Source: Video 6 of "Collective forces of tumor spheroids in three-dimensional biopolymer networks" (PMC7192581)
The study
The authors develop a method to estimate the mechanical forces that multicellular tumor aggregates exert on a surrounding collagen gel. They film marker beads in the gel, track bead displacement between images, and compare the measured deformations with computer simulations of a sphere in collagen. They use spheroids grown from cell lines or primary cells, and tumoroids, which are small pieces of patient tumor tissue.

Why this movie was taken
It is an example of a tumoroid, used to test the method on tissue that is not spherical. The tumoroid comes from a Luminal B breast cancer patient (no prior chemotherapy) and is embedded in 1.2 mg/ml collagen; no drug treatment is described. Single-panel brightfield view with no fluorescent label; the small dark specks spread through the gel are 4 µm silica beads added as position markers. Gels polymerized for about 1 h before imaging. 4x objective, one image every 10 min for about 24 h at 37 °C and 5% CO2; clock at upper left (HH:MM:SS). Scale bar 200 µm.

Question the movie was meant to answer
How do the tumoroid and the beads in the surrounding gel behave over a day in collagen, and does anything change in shape or position?

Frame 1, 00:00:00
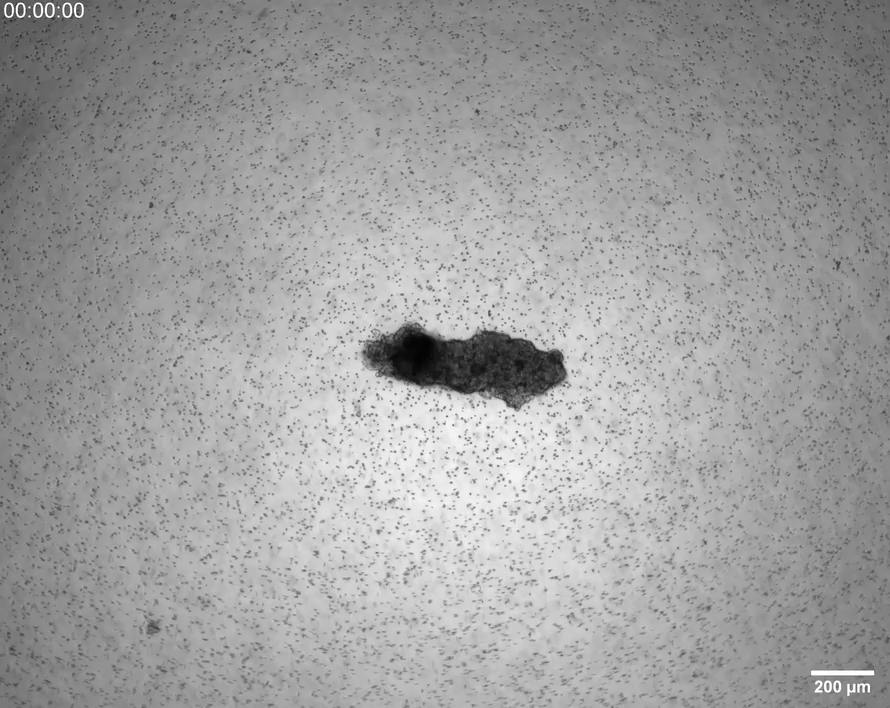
The tumoroid is a fragment of Luminal B breast carcinoma, its cells still joined in a compact, elongated piece about 640 µm long and roughly 200 µm wide. Luminal tumor cells are typically epithelial and held together by E-cadherin junctions, while patient fragments may also carry stromal cells such as fibroblasts; without labels this frame cannot tell them apart. In other tumor aggregates, cells at the surface grip collagen through integrins and pull with actomyosin. Because collagen fibers stiffen under tension and buckle under compression, that pull spreads far into the gel and draws the embedded beads inward. The experiment asks how strongly this non-spherical tissue pulls, and whether it changes shape, moves or sends out cells.

At the start, the tissue appears not yet to have invaded: its outline is lobed but closed, with no strands or single cells entering the collagen. Most of its margin is smooth and cohesive, whereas one tip is a looser cluster of rounded cells, perhaps weakly attached or damaged during preparation. The very opaque region beside that tip is probably thicker or more densely packed tissue, possibly including dead cells. Beads lie scattered around it without obvious crowding at its surface, giving the reference positions; one frame cannot show whether traction has already begun.

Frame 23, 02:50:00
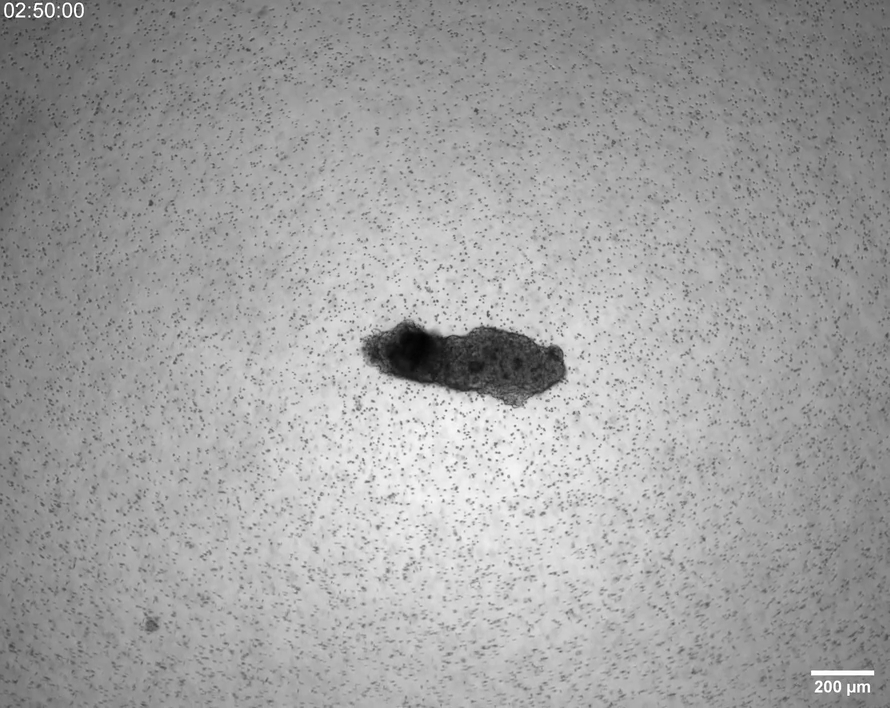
The tumoroid is already pulling on the collagen while its surface cells settle into a smoother margin. Beads roughly 150-200 µm from its upper and lower sides come about 15 µm closer together across the tissue, and those off its two ends about 9 µm, with the motion fading farther out. Such convergence on the tissue points to contraction, probably surface cells gripping fibers through integrins and pulling with actomyosin. Surface tension of the whole tissue could add to it, as proposed for glioblastoma spheroids (PMC11069407). Part of the tissue's own shift of roughly 10 µm is drift, since beads in all corners move the same way in the first half hour, but drift cannot bring opposite sides together.

Small bumps along the main body even out and the pointed lower lobe becomes blunter, while overall length barely changes. Cells there are probably rearranging under cortical tension and cell-cell adhesion, perhaps also spreading on the collagen. The body transmits slightly more light, which could reflect flattening or a focus change. No cells or strands visibly enter the collagen, and the looser tip stays attached.

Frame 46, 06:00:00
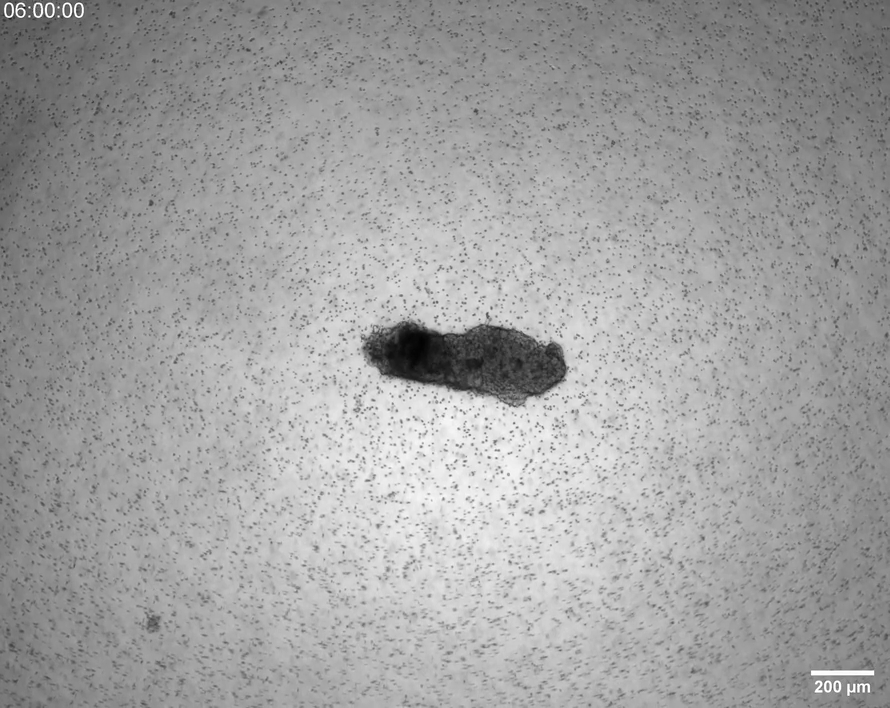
The tumoroid keeps drawing the gel inward and sends out its first process. Beads above and below it come another 8 µm closer together, and those off its ends another 5 µm, so contraction continues at roughly half its earlier average rate. The pull may be nearing balance with the resistance of the collagen, which stiffens under tension in other work.

On the upper margin, a pale thin stalk appears at about 05:00 and by 06:00 bridges the gap to a dark clump of beads that already lay there. A surface cell is probably extending an actin-driven protrusion along fibers, and the tissue and beads have also drawn closer. A second, very faint process may be starting beneath the knob.

The tissue itself remodels cohesively and grows slightly wider while its length barely changes. The opaque mass near the looser tip loses its sharp edge, the margin below it straightens and the knob at the opposite end broadens into the body. Surface tension from adhesion and cortical actomyosin probably drives this rounding, with cells rearranging or the thick region flattening. Rounded cells at the loose tip remain attached.

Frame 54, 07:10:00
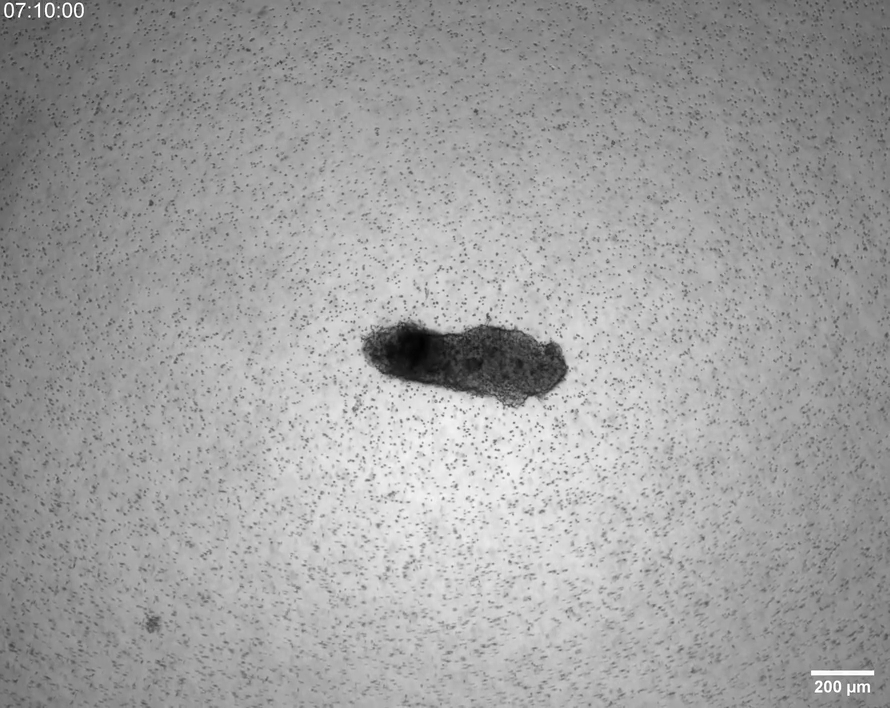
Surface cells begin to extend into the collagen while the tumoroid stays cohesive. In the notch between the knob and the lower lobe, a faint process present at the start of the interval lengthens from a short stub to roughly 45 µm, probably an actin-rich protrusion or an elongating cell holding fibers through integrins. On the upper margin, the pale stalk still reaches the dark bead clump, so the clump is a marker beside a cell process and only the stalk belongs to the tissue.

Elsewhere the changes are small. The margin near the opaque mass evens out further and the blunt lower lobe becomes slightly knobbly, as small groups of surface cells round up or push outward. Fine irregular points appear above the opaque mass. The internal texture looks grainier, which tighter packing or a slight focus change could explain.

The gel is still being drawn in, but slowly: beads above and below come only about 2 µm closer in this time. The tissue therefore pulls steadily while its first protrusions form, and no cell has left it.

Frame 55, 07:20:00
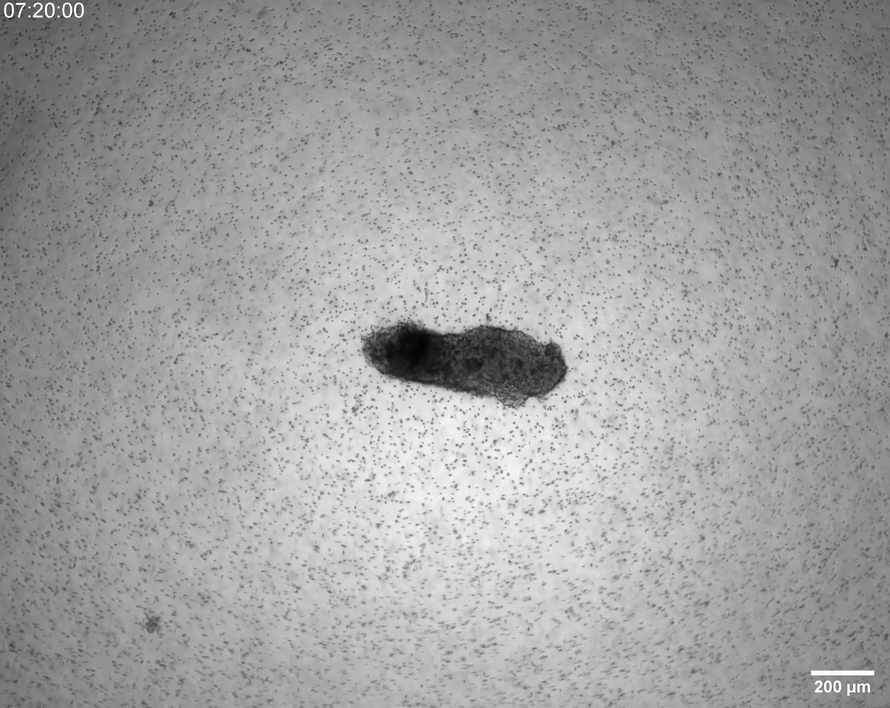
The tumoroid does not visibly change over these ten minutes. Its outline, the knobbly lower lobe, the stalk on the upper margin and the thin process beneath the knob all persist, and beads beside the tissue move by well under a micrometre. No cell separates from the tissue.

This stillness fits remodelling that takes hours, as expected when cells joined by adhesions slowly exchange neighbours, and argues against an abrupt contraction of the whole tissue. The bumps on the lower lobe keep nearly the same form, so they are probably small groups of surface cells rather than short-lived membrane blebs, which in other cells typically grow and retract within a minute or two. Steady bead positions do not mean zero force: the gel stays as far drawn in as before, so the tissue is probably holding its tension, with any further pull too slow to show in one interval.

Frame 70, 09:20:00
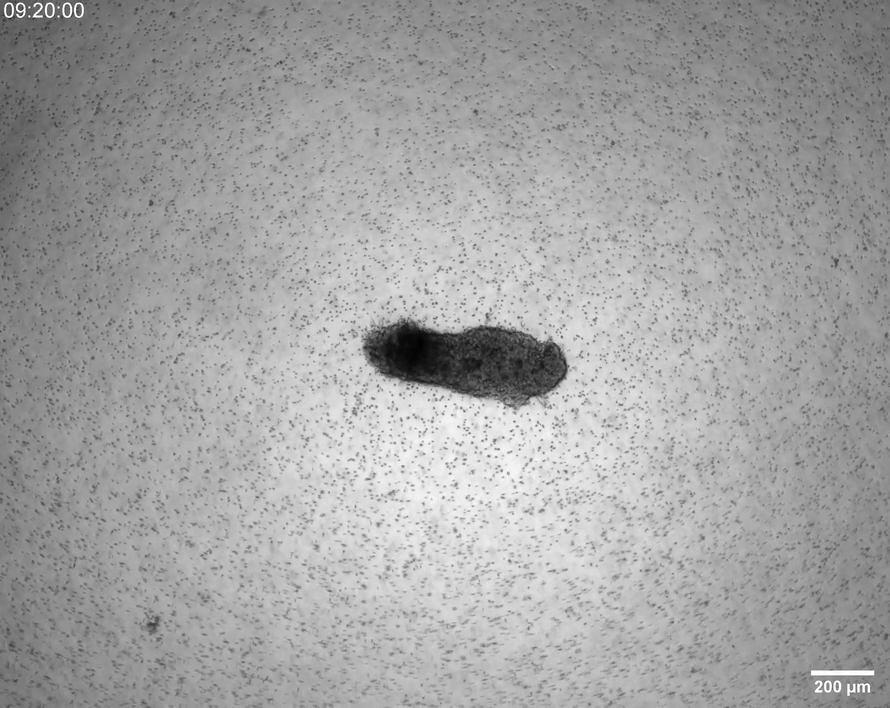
More surface cells are now reaching into the collagen. Along the upper side of the loose tip and beside the opaque mass, the margin changes over the two hours from a granular edge to a fringe of fine, outward-pointing spikes, with short ones at the knob. Beneath the knob, the thin process persists and its two edges become distinct, as if an elongated cell were following it outward. Gradual appearance and outward direction suggest actin-driven protrusions or elongating cells gripping fibers through integrins. If tip cells are responsible, my early suggestion that they might be damaged becomes less likely, at least for some.

A few small oval bodies lie just off the loose tip and the upper margin. They may be the first cells to leave, but links out of focus cannot be excluded. Tumor and stromal cells remain indistinguishable, and the main body stays cohesive.

Beads above and below the tissue come another 4 µm closer, while those off its ends hold still. Outgrowth therefore follows hours of gel contraction; in fibrosarcoma spheroids, too, strong pulling precedes invasion (PMC4791242). Taut, aligned fibers may help cells leave, though alignment is not visible here.

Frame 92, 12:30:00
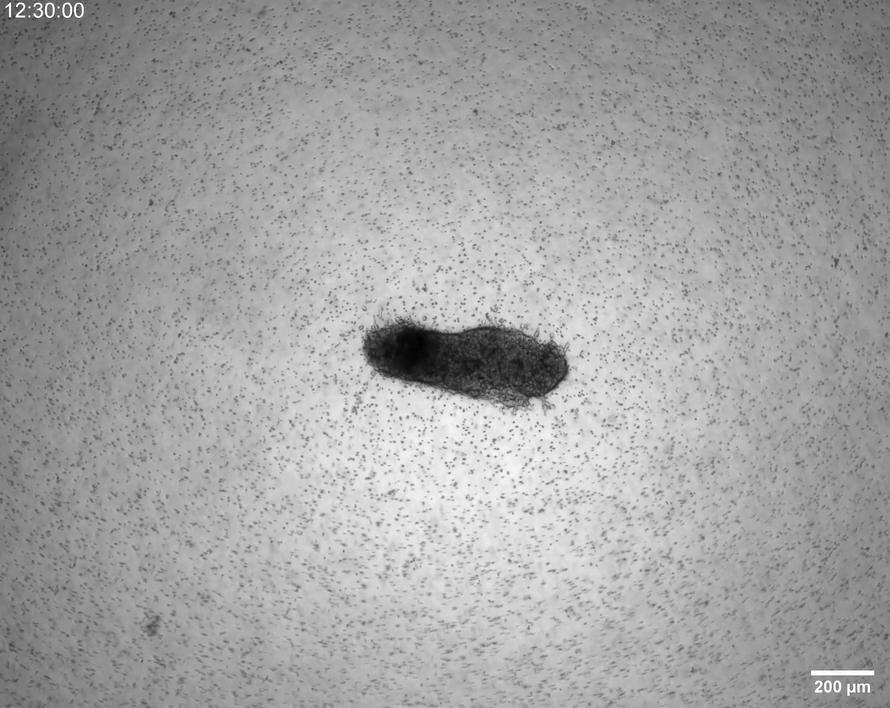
Surface cells are now extending from several parts of the tumoroid, and the first have left it. Above the loose tip, one process swells at its end, loses its link to the margin at about 10:30 and moves roughly 40 µm away in the next two hours as a small oval body. A complete outline and steady outward travel make a migrating cell likely. Several similar bodies lie off the upper margin and beside the opaque mass. Cell crawling on collagen through actin and integrins would explain this; matrix-cutting proteases may help, but this movie cannot test that. The cells could be fibroblasts or tumor cells with mesenchymal behaviour.

Other cells stay attached as thin strands, two of them tall and narrow above the loose tip and more beside and beneath the knob. The lower lobe spreads along the underside as a paler, looser border, suggesting that its surface cells are loosening or crawling out. On the upper margin, the stalk to the bead clump is joined by neighbouring processes.

The core widens slightly and keeps nearly the same length. Beads above and below come another 3 µm closer, so contraction goes on, but far more slowly than in the first hours.

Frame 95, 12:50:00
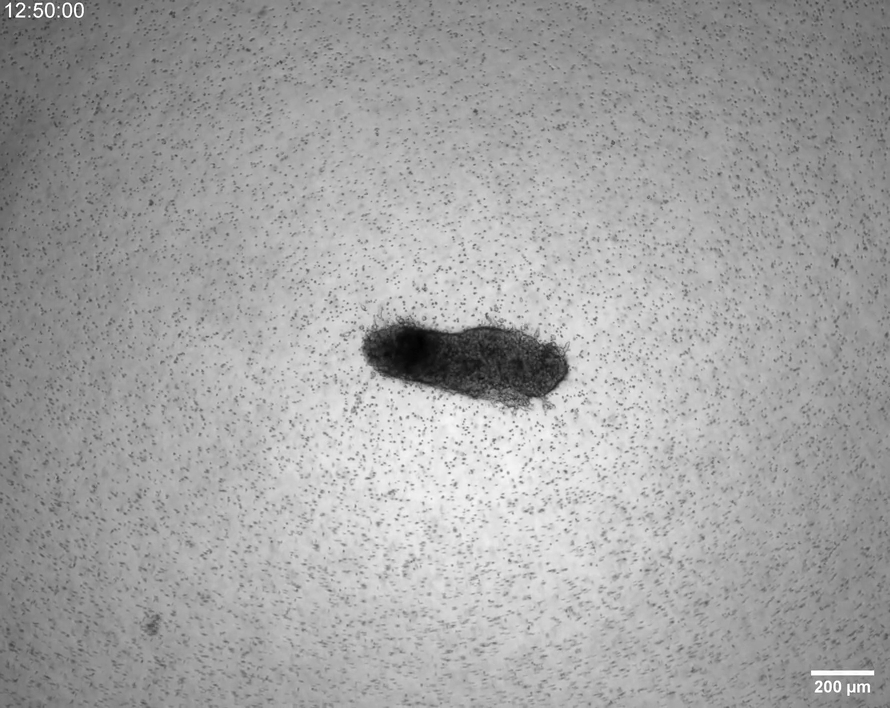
The tumoroid holds its form over these twenty minutes, and its outgrowth advances too little to see. The strands above the loose tip, those around the knob and the tuft on the upper margin keep nearly the same positions and lengths, the paler border of the lower lobe persists, and no cell detaches. This pause need not mean growth has stopped: strands that took hours to reach tens of micrometres would add only a few micrometres in this time, close to what can be resolved here.

Their persistence favours elongated cells or stable protrusions anchored to collagen over individual filopodia, which in many other cells extend and retract within minutes. Beads beside the tissue and far out in the gel also stay put, so the anchored cells produce no sudden pull visible by eye, although they may hold a steady tension.

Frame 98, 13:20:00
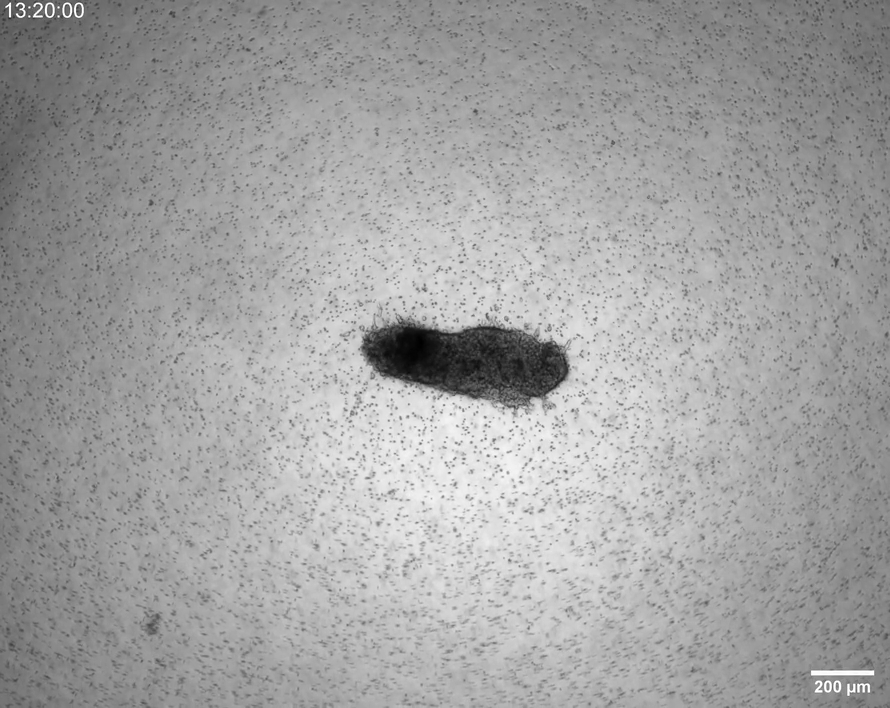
Cells move away from the tumoroid within this half hour. A rounded body just above the knob travels about 30 µm outward, roughly 1 µm per minute, leaving a closed tissue edge behind. The speed and direction suggest a cell crawling or squeezing out through the collagen and not a slowly growing protrusion. Above the loose tip, the already separate oval body moves about 15 µm farther, and the taller of the two thin strands shifts outward as a whole, its base drawing away from the margin. That strand is therefore probably an elongated cell on its way out.

Other processes stay anchored. The one beside the knob lengthens by roughly 10 µm, while the strands beneath the knob and the paler border of the lower lobe barely change, so neighbouring cells advance unevenly, perhaps because local fiber spacing or adhesion differs.

The tissue's body keeps its shape, and beads on opposite sides come closer by less than 1 µm. Individual cells can therefore leave without a sudden pull on the gel or an obvious release of it.

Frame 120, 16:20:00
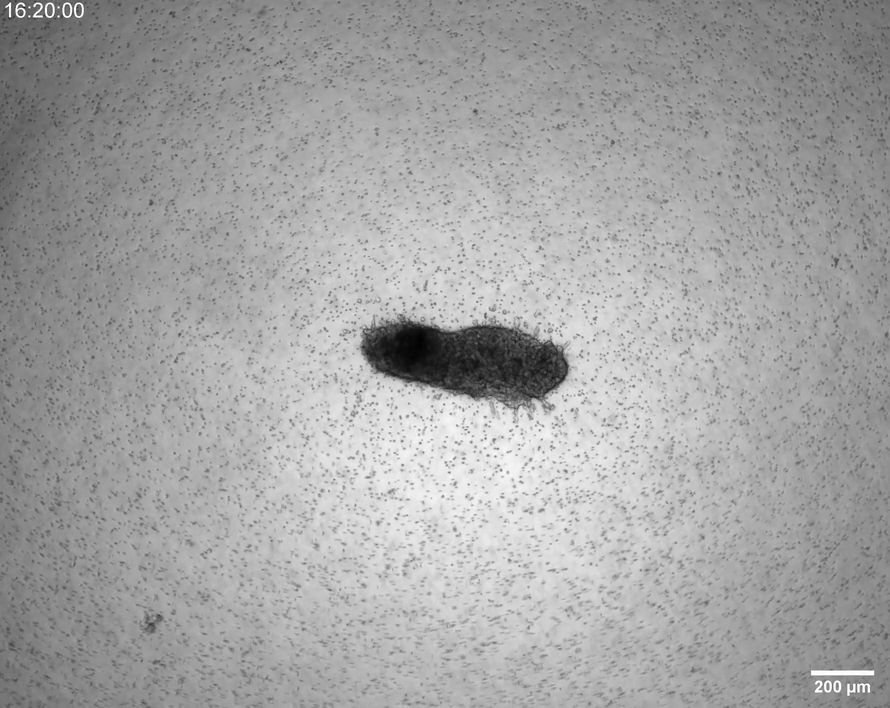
Elongated cells continue to leave the tumoroid while new ones emerge from the underside. Above the loose tip, the taller strand breaks its link to the margin at about 14:10, moves outward and rounds into a pale body roughly 90 µm from the tissue. It lies near the earlier oval body, which has almost stopped, so both small objects beyond the tip are probably detached cells. The shorter strand beside them stays attached. Rounded and oval bodies also lie off the upper margin, at least one of them having moved away in this interval.

On the underside, the loose layer of the lower lobe resolves into separate finger-like processes, and its pale, ragged border narrows. The layer has probably partly drawn back while some cells elongate along fibers; one near the middle of the body now shows a small gap from the margin. The process beside the knob first extends and then becomes stubbier, possibly from weakened integrin grip.

The body keeps its length. Beads above and below come less than 2 µm closer in three hours, so contraction has nearly levelled off while cell escape goes on.

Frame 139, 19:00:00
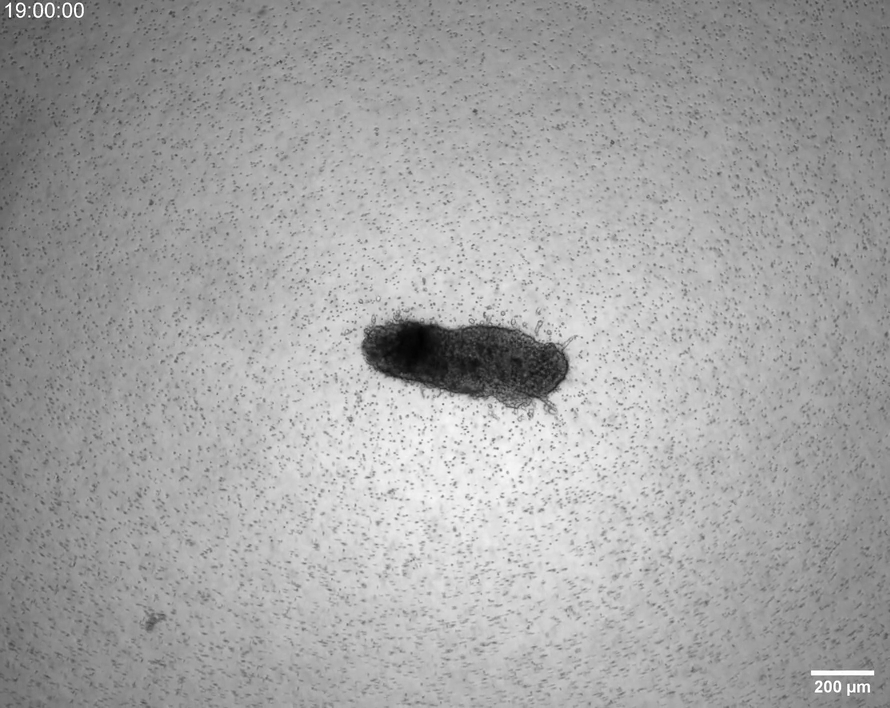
Cells keep separating from the tumoroid, and about fifteen small bodies now lie off its margins. On the underside, the elongated mid-body cell loses contact and by mid-interval appears as two bodies, one rounded and one drawn out, which could be two cells or a division. The fingers of the lower lobe swell at their ends, and by 19:00 one such end sits apart from its stalk. The lobe's pale border smooths as they leave, so surface cells there may be spreading over the tissue again. On the upper margin, an elongated cell lengthens, then pulls its base free and stays a short way out.

Other processes remain attached and dynamic. Beside the knob, the stubby process re-extends within about an hour into a thin strand roughly 50 µm long that reaches a group of beads and persists, so its earlier shortening was temporary. Beneath the knob the strand thickens at its end. Renewed actin-driven extension secured by integrins probably underlies both.

Beads above and below the tissue no longer approach each other, and those off its ends gain only about 2 µm. The gel thus stays drawn in, as if the tissue holds its tension without adding much.

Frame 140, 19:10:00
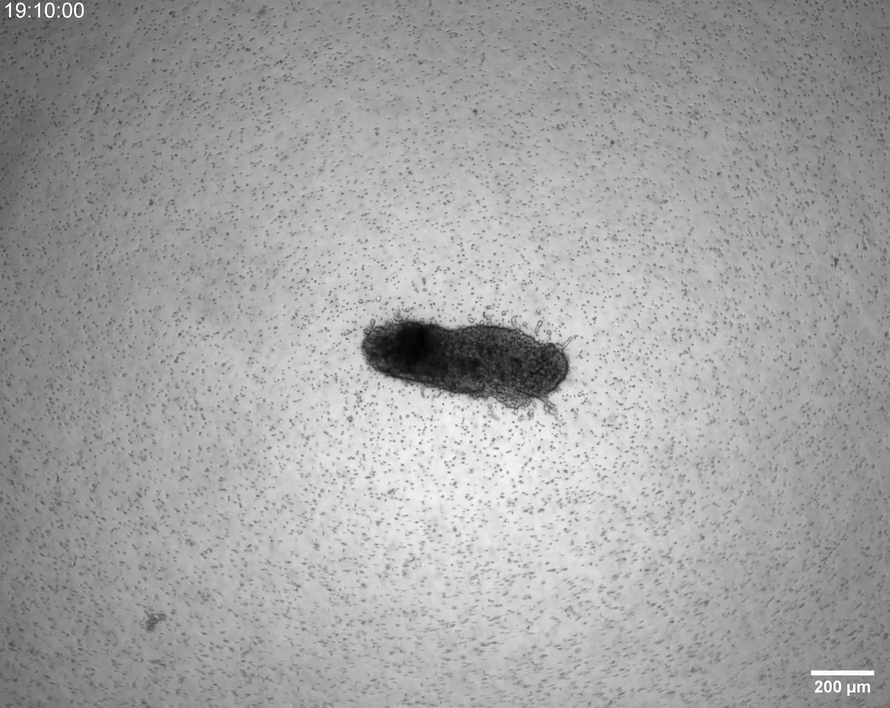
The tumoroid does not visibly change its overall form over these ten minutes, but one cell at its surface does. Above the loose tip, the slender cell shortens and becomes rounder, still tethered by a short stalk, as if it were releasing its leading grip on the collagen; actomyosin contraction could drive such rapid rounding. The thin strand beside the knob may draw in by a few micrometres, too close to what can be resolved to count as retraction. The elongated cell on the upper margin and the strand beneath the knob stay in place.

The two bodies below the lower lobe keep their shapes and remain apart from the margin, which fits cells already resting in the gel better than processes that would extend or retract from the tissue.

Beads near and far stay put to within half a micrometre, so the rounding cell releases too little tension to be seen, and the gel remains as drawn in as before.

